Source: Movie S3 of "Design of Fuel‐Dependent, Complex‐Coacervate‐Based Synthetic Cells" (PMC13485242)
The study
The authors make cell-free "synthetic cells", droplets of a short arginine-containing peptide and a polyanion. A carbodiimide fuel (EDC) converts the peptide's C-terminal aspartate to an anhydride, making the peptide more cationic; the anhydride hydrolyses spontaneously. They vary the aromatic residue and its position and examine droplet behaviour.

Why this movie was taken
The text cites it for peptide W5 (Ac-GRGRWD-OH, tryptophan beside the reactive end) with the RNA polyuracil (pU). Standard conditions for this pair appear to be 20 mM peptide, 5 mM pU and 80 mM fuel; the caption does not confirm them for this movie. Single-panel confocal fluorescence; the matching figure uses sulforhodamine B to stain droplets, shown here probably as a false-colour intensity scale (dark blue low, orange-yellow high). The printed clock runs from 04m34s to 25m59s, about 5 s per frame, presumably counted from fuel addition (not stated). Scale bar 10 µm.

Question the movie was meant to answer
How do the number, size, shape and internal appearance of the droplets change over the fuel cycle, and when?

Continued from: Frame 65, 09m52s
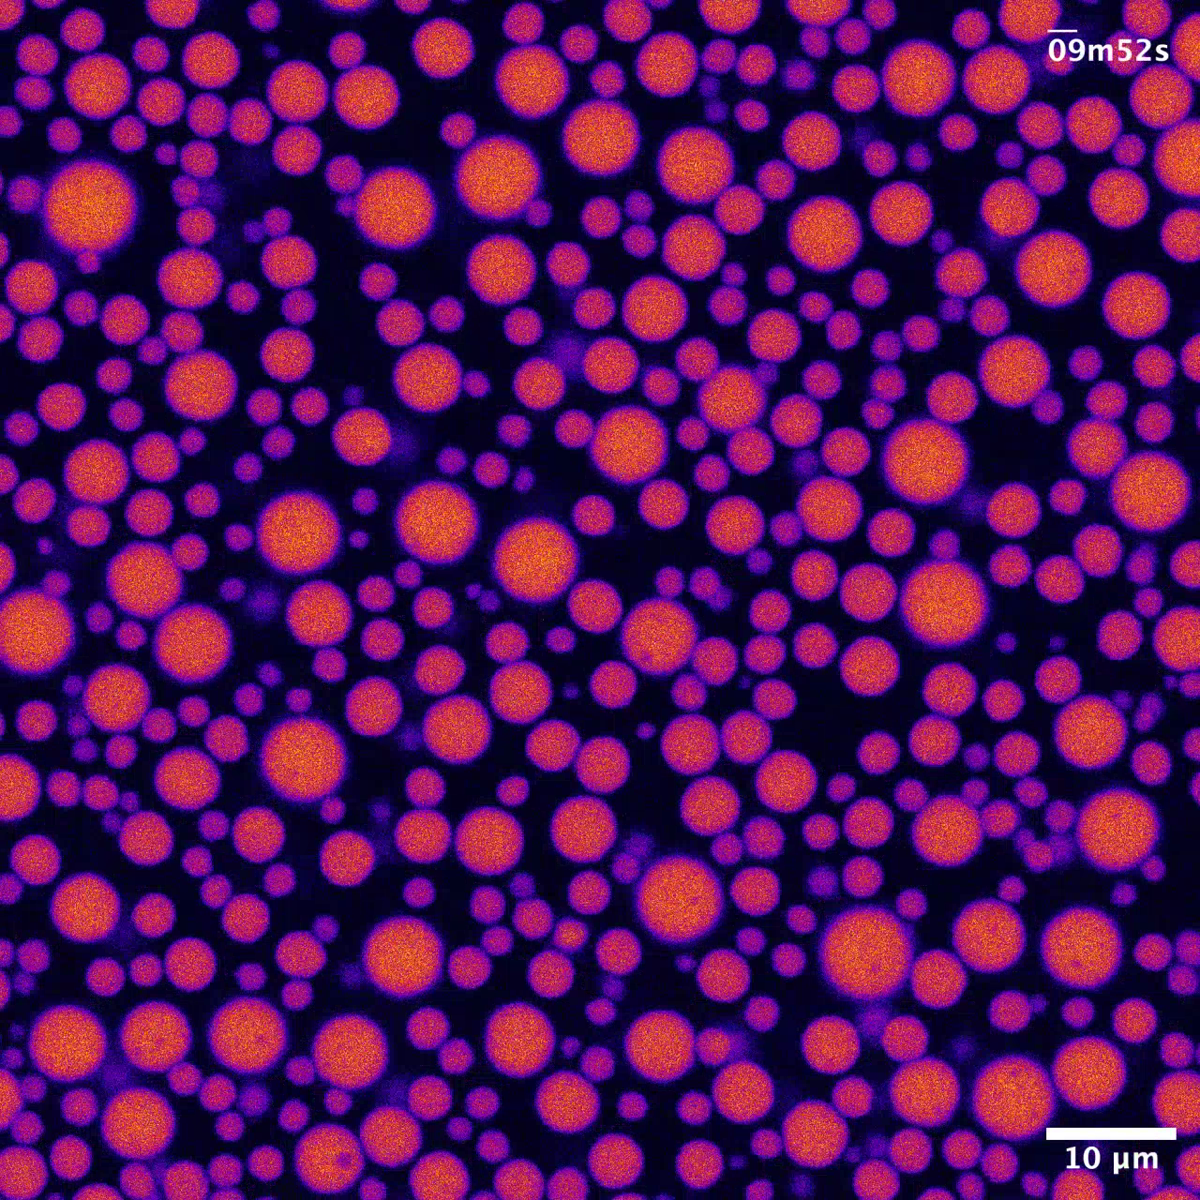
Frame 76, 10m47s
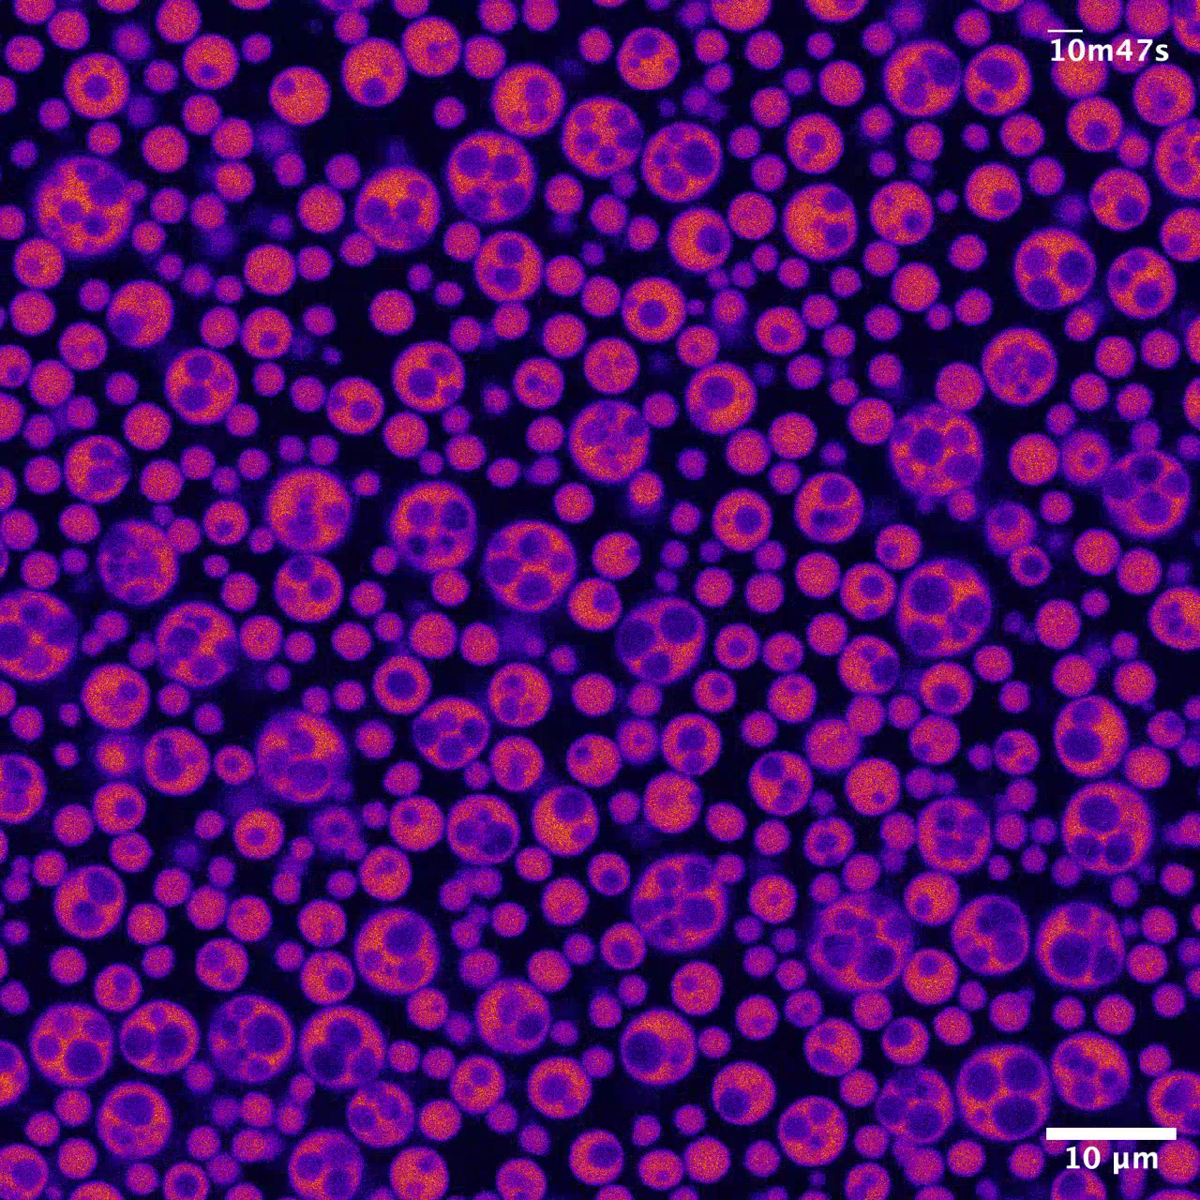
The droplets are now hollowing from within, confirming that the dark spots seen at 09m52s were early vacuoles. Anhydride hydrolysis has probably overtaken activation: as W5 regains negative charge, it stops bridging the RNA and dilute phase separates inside the coacervate.

Size sets the order. Nearly all droplets above 5.5 µm carry small vacuoles by about 10m17s, when only a few below 4.5 µm do; by 10m47s so do about three quarters of those between 3.5 and 4.5 µm and a fifth of those between 2.5 and 3.5 µm, while smaller ones stay uniform. Onset within tens of seconds across the field points to a shared chemical threshold. The delay in small droplets fits diffusion, since deactivated peptide reaches their surface before it can build up inside. In another carbodiimide-fuelled coacervate, larger droplets also hollow sooner, attributed to a core depleted of active peptide (PMC10582082).

Vacuoles enlarge and probably merge, leaving several in large droplets but often one in smaller ones, separated by thin coacervate walls. They are brighter than the surrounding dilute phase, suggesting trapped RNA and dye, although out-of-focus light contributes. The droplets, whose size had been nearly steady, now swell: those above 4.5 µm gain roughly 10 to 15% in diameter, probably because water enters faster than released material escapes.

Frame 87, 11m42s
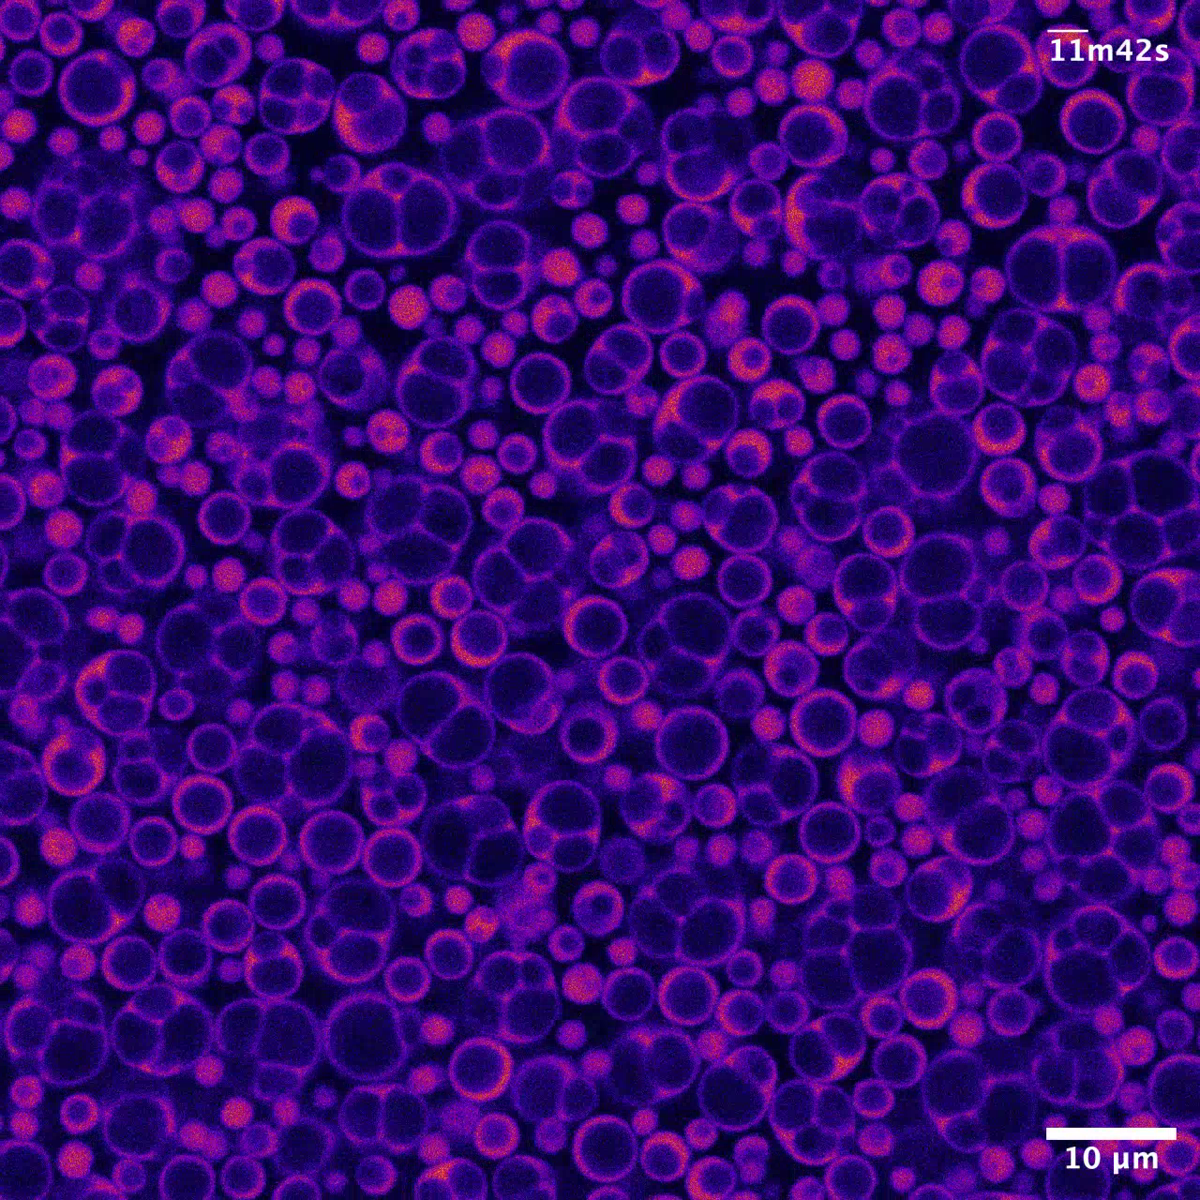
The vacuoles have taken over the droplets, turning most large and mid-sized ones from coacervate with pockets into thin-walled capsules or foam-like clusters. As W5 loses its anhydride, coacervate becomes dilute phase inside, and the remainder stretches into shells and partitions. Vacuoles also merge: one upper-left droplet goes from several small pockets to two large lumens plus a small one, widening from about 6.5 to 9 µm.

Swelling has accelerated, so water probably enters under osmotic pull from trapped RNA, its counterions and released peptide. Outer walls bulge around each lumen and dye-rich coacervate gathers where walls meet, as in soap foam, so the material still flows and surface tension still shapes it.

The size rule holds: mid-sized droplets often become single-lumen shells, while many below about 2.5 µm stay uniform and bright. Crowded capsules touch largely without merging, consistent with surface repulsion. Most walls still look closed, so widespread bursting has not begun.

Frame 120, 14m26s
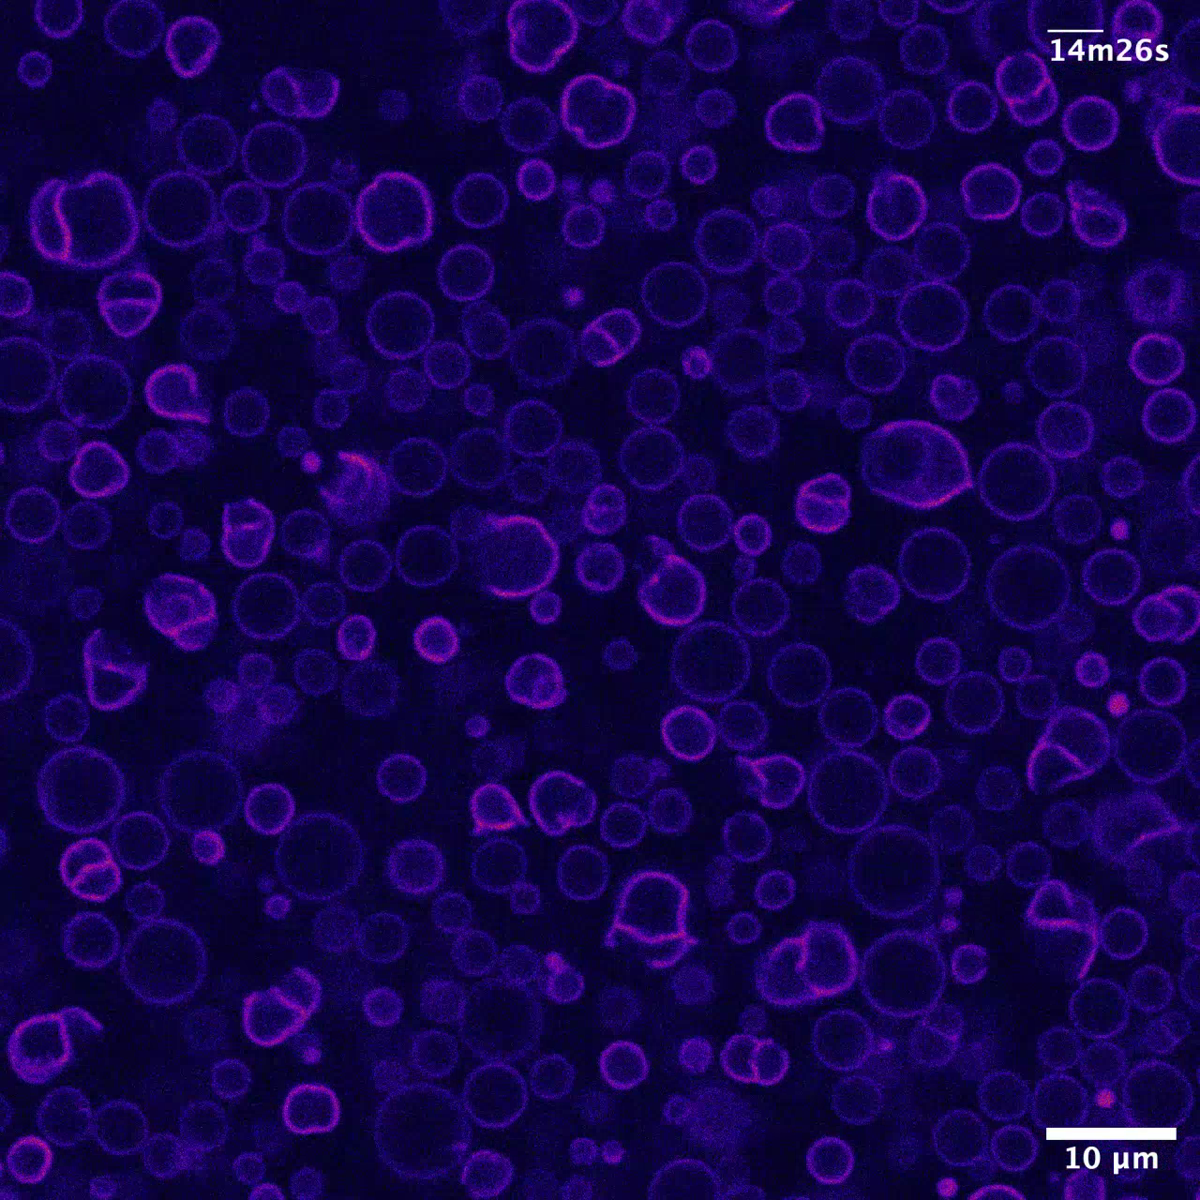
The capsules are failing, as continued swelling gives way to rupture and collapse. Until about 12m30s the lumens keep enlarging and crowd together. Multi-lumen capsules then begin to lose compartments one at a time. Below centre, a two-lumen capsule keeps a flat partition until 12m27s; by 12m32s one lumen is gone and the old partition bulges outward around the survivor, showing that the remaining lumen was pressurised. Other partitions disappear without visible collapse, leaving one larger lumen, so some compartments probably merge instead. The field becomes sparser and is dominated by thin, single-lumen spheres, although drift out of the optical plane may account for some losses. Most small, uniform droplets also hollow out or vanish, so their size delayed decay without preventing it.

From 13m02s, angular, open-sided and folded shells multiply. They form when a surviving lumen contracts, as below centre between 12m57s and 13m02s: the old partition remains as a flat base, its corners drawn into stubs left by the lost compartment. Their walls are brighter than those of intact spheres, probably because they thicken as they contract. Corners persist to 14m26s, whereas early coacervate rounded up within seconds. Attached remnants may hold them, and the wall may also have become more viscous, perhaps through tryptophan contacts. Dye-poor lumens and thinner walls dim the scene overall, yet the gaps between capsules are clearly brighter than between the early droplets, consistent with released dye, although out-of-focus walls contribute.

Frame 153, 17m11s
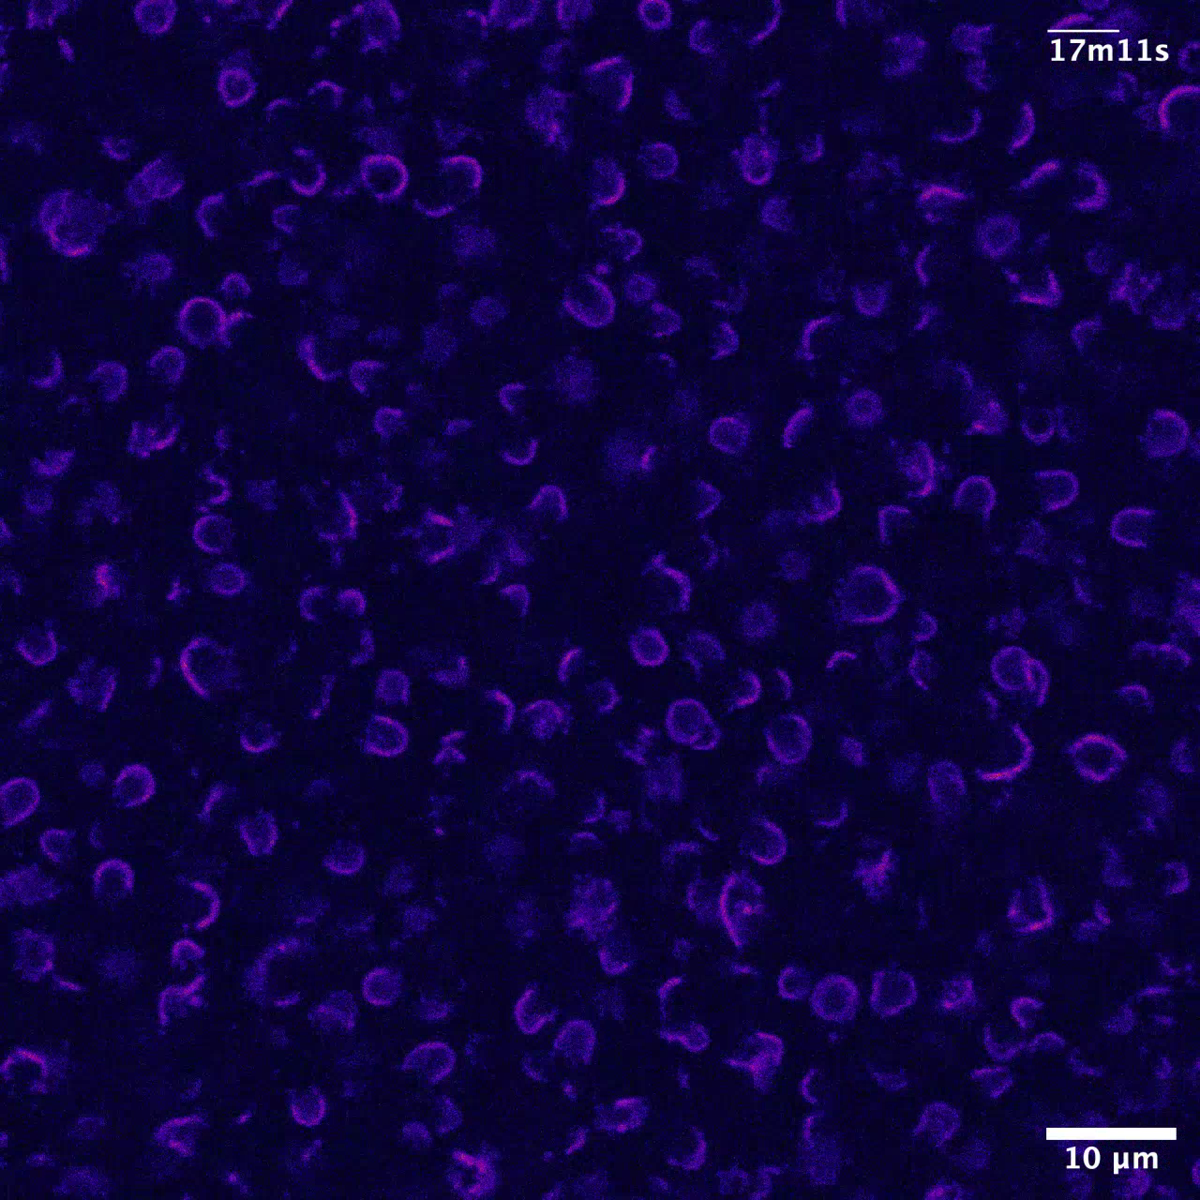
The system passes from inflated capsules to open remnants, in two steps. First, large, thin spheres collapse into smaller rings with brighter walls, most by about 14m55s. Single capsules can be followed: several shrink from about 6 or 7 µm to about 4 µm within 5 to 15 s, while the wall signal above the lumen rises by about half. They have probably burst, expelled their contents and contracted under wall tension, as reported for shells in a related fuelled coacervate (PMC10582082). The wall brightens less than its loss of area alone would predict, so some coacervate may also be lost, although thickening of a wall near the optical limit is hard to read. The squared-off shell below centre becomes round by about 15m06s, trailing remnants of its lost compartment, so its wall is still fluid enough to relax, only slowly.

Second, rings begin to appear as cups from about 15m05s. Cups dominate by 16m41s and are largely crescents and specks by 17m11s. The partitioned upper-left capsule opens between 15m21s and 15m36s, then becomes ragged by 16m46s. Holes now widen instead of resealing, probably because continuing anhydride hydrolysis dissolves walls from their rims; tumbling may also bring existing holes into view. The area occupied by shells falls by about a third after 15m06s while the surviving walls stay nearly as bright, so coacervate is lost at edges more than by uniform thinning.

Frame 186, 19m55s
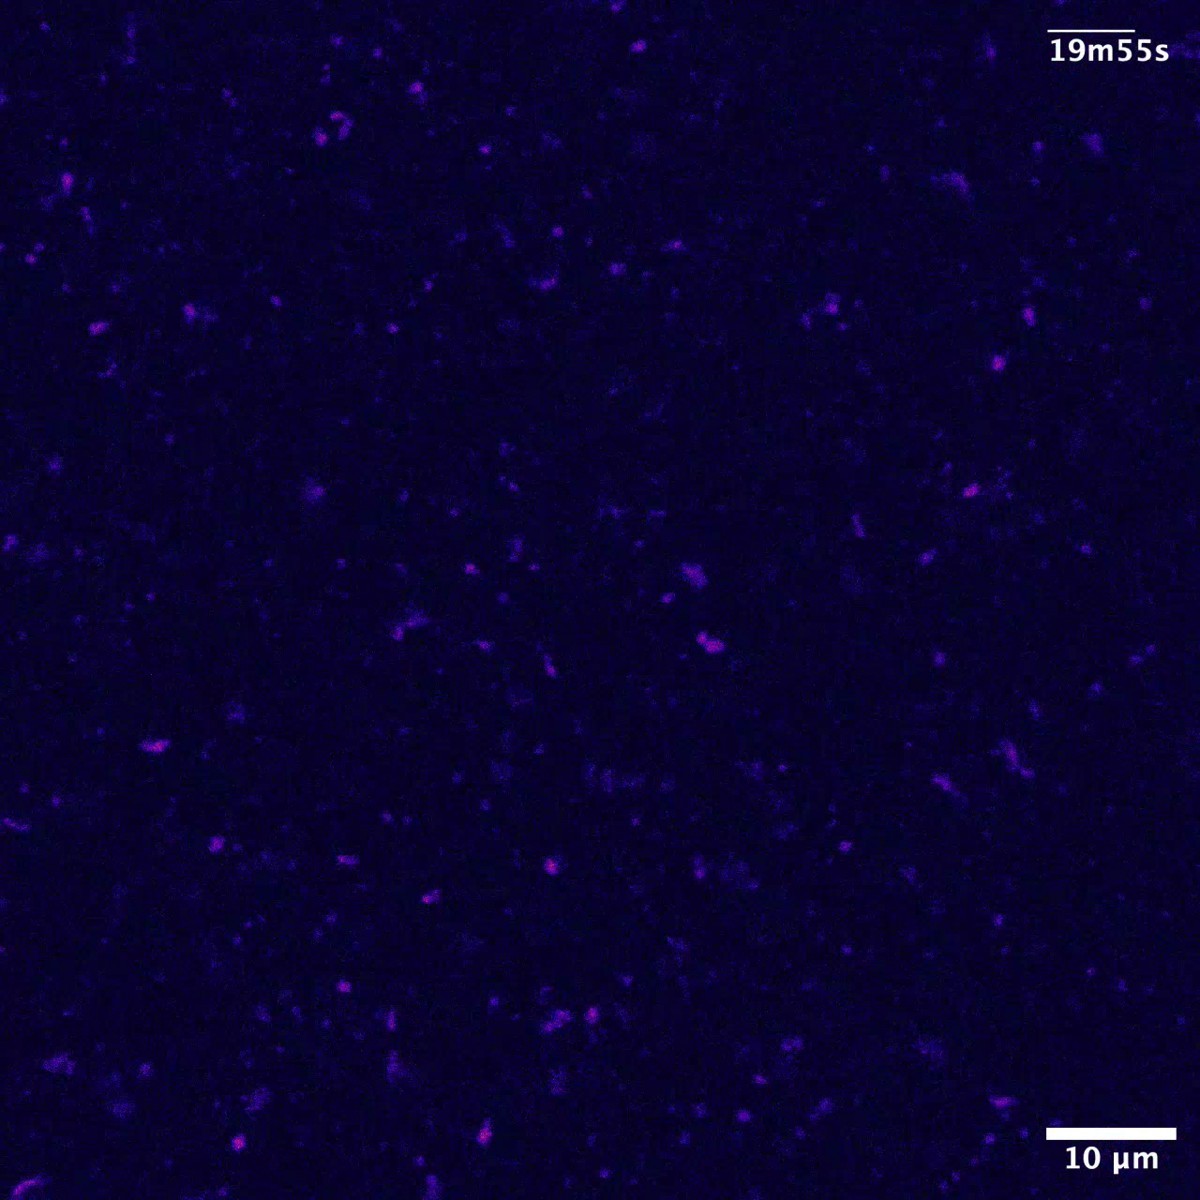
The condensed phase is now breaking up and dissolving, probably because too little anhydride remains to bridge the RNA. Cups and crescents still abound at 17m41s, but by 18m30s most are short arcs or ragged patches and only a few rings survive. By 19m00s curved strips and specks dominate, and at 19m55s the sparse remnants are mostly 1 µm or smaller, with a few elongated pieces near 2 µm. Small, faint pieces multiply until about 19m and then decline, so fragmentation comes before net loss of pieces; the area they cover falls by about four fifths over the whole interval.

The walls lose extent more than local brightness: the brightest surviving pieces are nearly as bright as the earlier crescents. Bleaching alone would not do this, so erosion from rims and holes fits better than uniform thinning, although drift out of plane may remove some pieces. Many fragments stay jagged or elongated rather than beading into spheres, which supports slow-relaxing, perhaps tryptophan-stiffened walls.

The dilute phase does not brighten further here, but it is already clearly brighter than between the early droplets. Most dye therefore probably left the coacervate earlier, while the droplets hollowed and the capsules failed, and these last fragments hold little of it. Whether the specks are the last coacervate or longer-lived peptide–RNA aggregates is unclear.

